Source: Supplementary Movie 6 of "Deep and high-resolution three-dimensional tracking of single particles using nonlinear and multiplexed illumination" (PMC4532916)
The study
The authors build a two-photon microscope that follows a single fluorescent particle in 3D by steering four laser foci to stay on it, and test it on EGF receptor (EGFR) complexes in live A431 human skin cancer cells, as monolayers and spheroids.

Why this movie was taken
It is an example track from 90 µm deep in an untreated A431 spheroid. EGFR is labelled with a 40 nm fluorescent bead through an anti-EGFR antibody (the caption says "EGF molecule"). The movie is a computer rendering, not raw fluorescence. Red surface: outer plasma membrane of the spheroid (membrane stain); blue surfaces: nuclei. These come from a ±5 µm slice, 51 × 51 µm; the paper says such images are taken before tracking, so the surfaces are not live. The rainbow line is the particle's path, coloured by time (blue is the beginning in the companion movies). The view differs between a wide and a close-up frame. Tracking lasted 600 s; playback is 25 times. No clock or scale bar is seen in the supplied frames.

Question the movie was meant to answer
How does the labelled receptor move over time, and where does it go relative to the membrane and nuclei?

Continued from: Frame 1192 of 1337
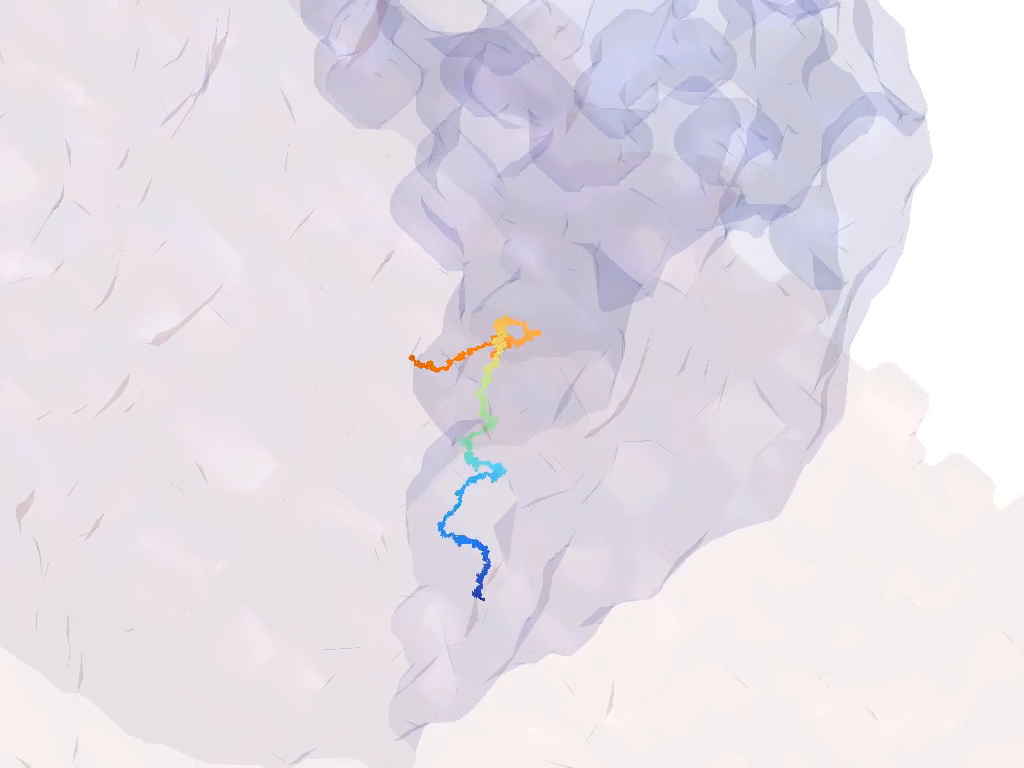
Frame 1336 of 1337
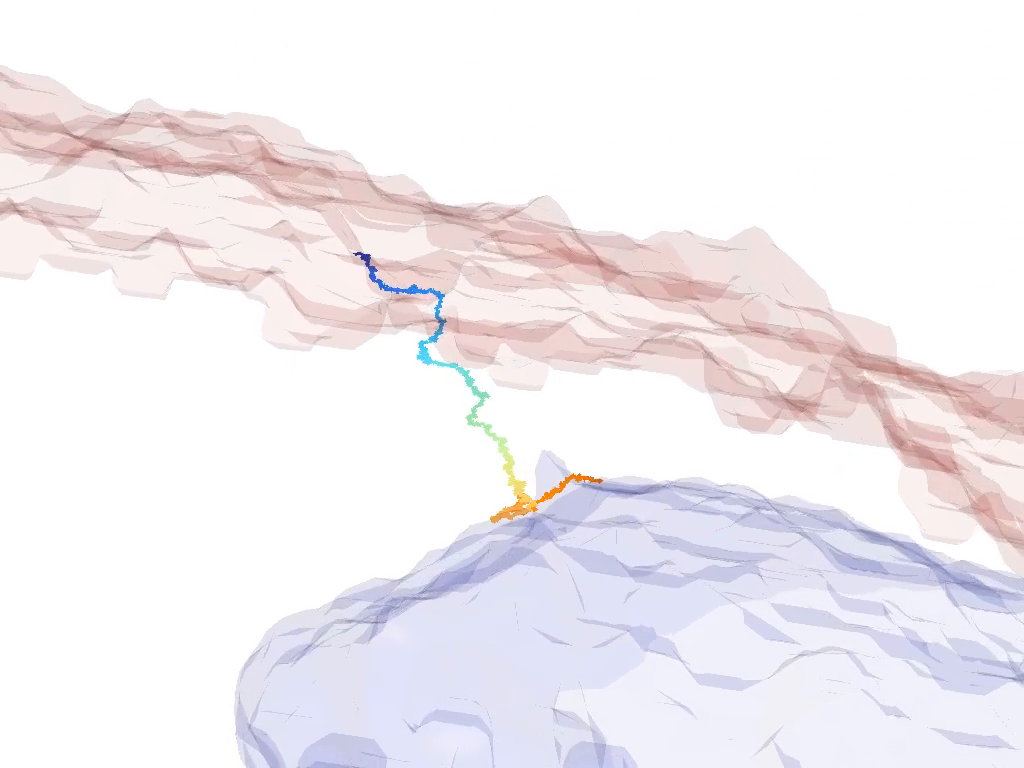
The EGFR complex makes no new movement, since the trail ends at the same bent tip throughout the turn. The recorded track is therefore complete as shown, and its stillness says nothing about tethering.

The turn carries the membrane from face-on to oblique and ends at the same angle from which the track was last seen growing. The complex starts within the membrane band, passes the band's inner drawn edge, crosses the unstained gap and reaches the face of the nucleus, where it wanders and runs both ways along the outline. Because the band is still oblique, its lower edge is partly the cut end of the slice, so the exact point of leaving the surface cannot be read here. The gap between the later path and the membrane is real, because two structures that separate in any view are separate in space.

This best fits an internalised receptor in an endosome that crept through the cortex and cytoplasm, then moved just outside the nucleus, probably by hindered diffusion, perhaps with weak or hindered motor pulls. Nuclear entry is not shown. Unrendered membranes, drift against the stored map and bead-induced crosslinking remain caveats, and one track cannot establish typical EGFR behaviour.

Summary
EGFR is a cell-surface receptor kinase that diffuses in the plasma membrane and, from other work, can be internalised and carried in endosomes along microtubules. No clock is shown. The path appears at about frame 300 and stops growing at about frame 955, so if all 600 s are drawn, each frame is about 0.9 s of tracking. After that only the view turns.

In the first two minutes, the complex jitters for about 20 s and then advances along the outer membrane band of a peripheral cell. It turns inward and pauses at about 3 min (frame 496). By 4.5–5.5 min (frames 601–652) it crosses the unstained gap, probably cytoplasm, and by about 6.5 min (frame 715) it reaches the nuclear outline. It runs one way along the nucleus by about 7.5 min (frame 796), returns to its earlier knot and lingers there until about 9 min. It then runs the other way until the track ends (frame 955). This best fits uptake into an endosome that moves slowly through cortex and cytoplasm by hindered diffusion, perhaps with weak motor pulls. No fast run is seen: the last run takes about a minute, whereas the fast run in the companion track at 50 µm depth is drawn as a smooth line within about 6 s.

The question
The movie answers this partly. The labelled complex moves irregularly, alternating net advance with local jitter, from the spheroid's membrane band to just outside the nucleus. Frame 367 shows the start, 652 the crossing of the gap, 715 arrival, and 796–955 movement both ways along the nucleus. Views near frame 763 see the membrane most nearly edge-on and show the inward step, face-on views near 1192 show that much of the travel also ran parallel to the membrane, and frames 1018–1024 show the knot and excursion lying just outside the nuclear outline.

Internalisation is likely but not proven: no endosome marker is present, almost no cell-cell membrane is drawn, and the surfaces predate the tracking. Nuclear entry is not shown, and the path's end lies clear of the rendered membrane, so a return to the surface is not shown either. Diffusion and slow transport cannot be separated by eye.

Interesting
First, inward movement gives way to travel along the nucleus in both directions. The nucleus may be a barrier, or perinuclear microtubules may guide the endosome. I am moderately confident in the change of direction, but not in its cause; the slow pace and the small loop at the knot favour hindered movement over sustained motor runs. Labelling microtubules and the nuclear envelope live, then applying nocodazole or a dynein inhibitor, would test this.

Second, the complex pauses near the membrane before crossing the gap (around frame 496). This could be an endocytic pit, an actin corral or a tethered endosome. Confidence is low, because the edge of the membrane band there is partly the cut end of the slice. Tracking with labelled clathrin and a pH-sensitive tag, with and without dynamin or actin inhibitors, could distinguish them.

Third, probable uptake occurs in an untreated spheroid. It could be basal turnover, or the antibody-coated bead may crosslink receptors and trigger it. In other work on A431 cells, dispersed anti-EGFR magnetic particles did not activate the receptor, whereas clustering them did and led to uptake [PMC3720882], so a bead would probably need to gather several receptors. Confidence in either is low from one track. Comparing monovalent Fab beads, bivalent beads and a kinase inhibitor across many tracks would help.

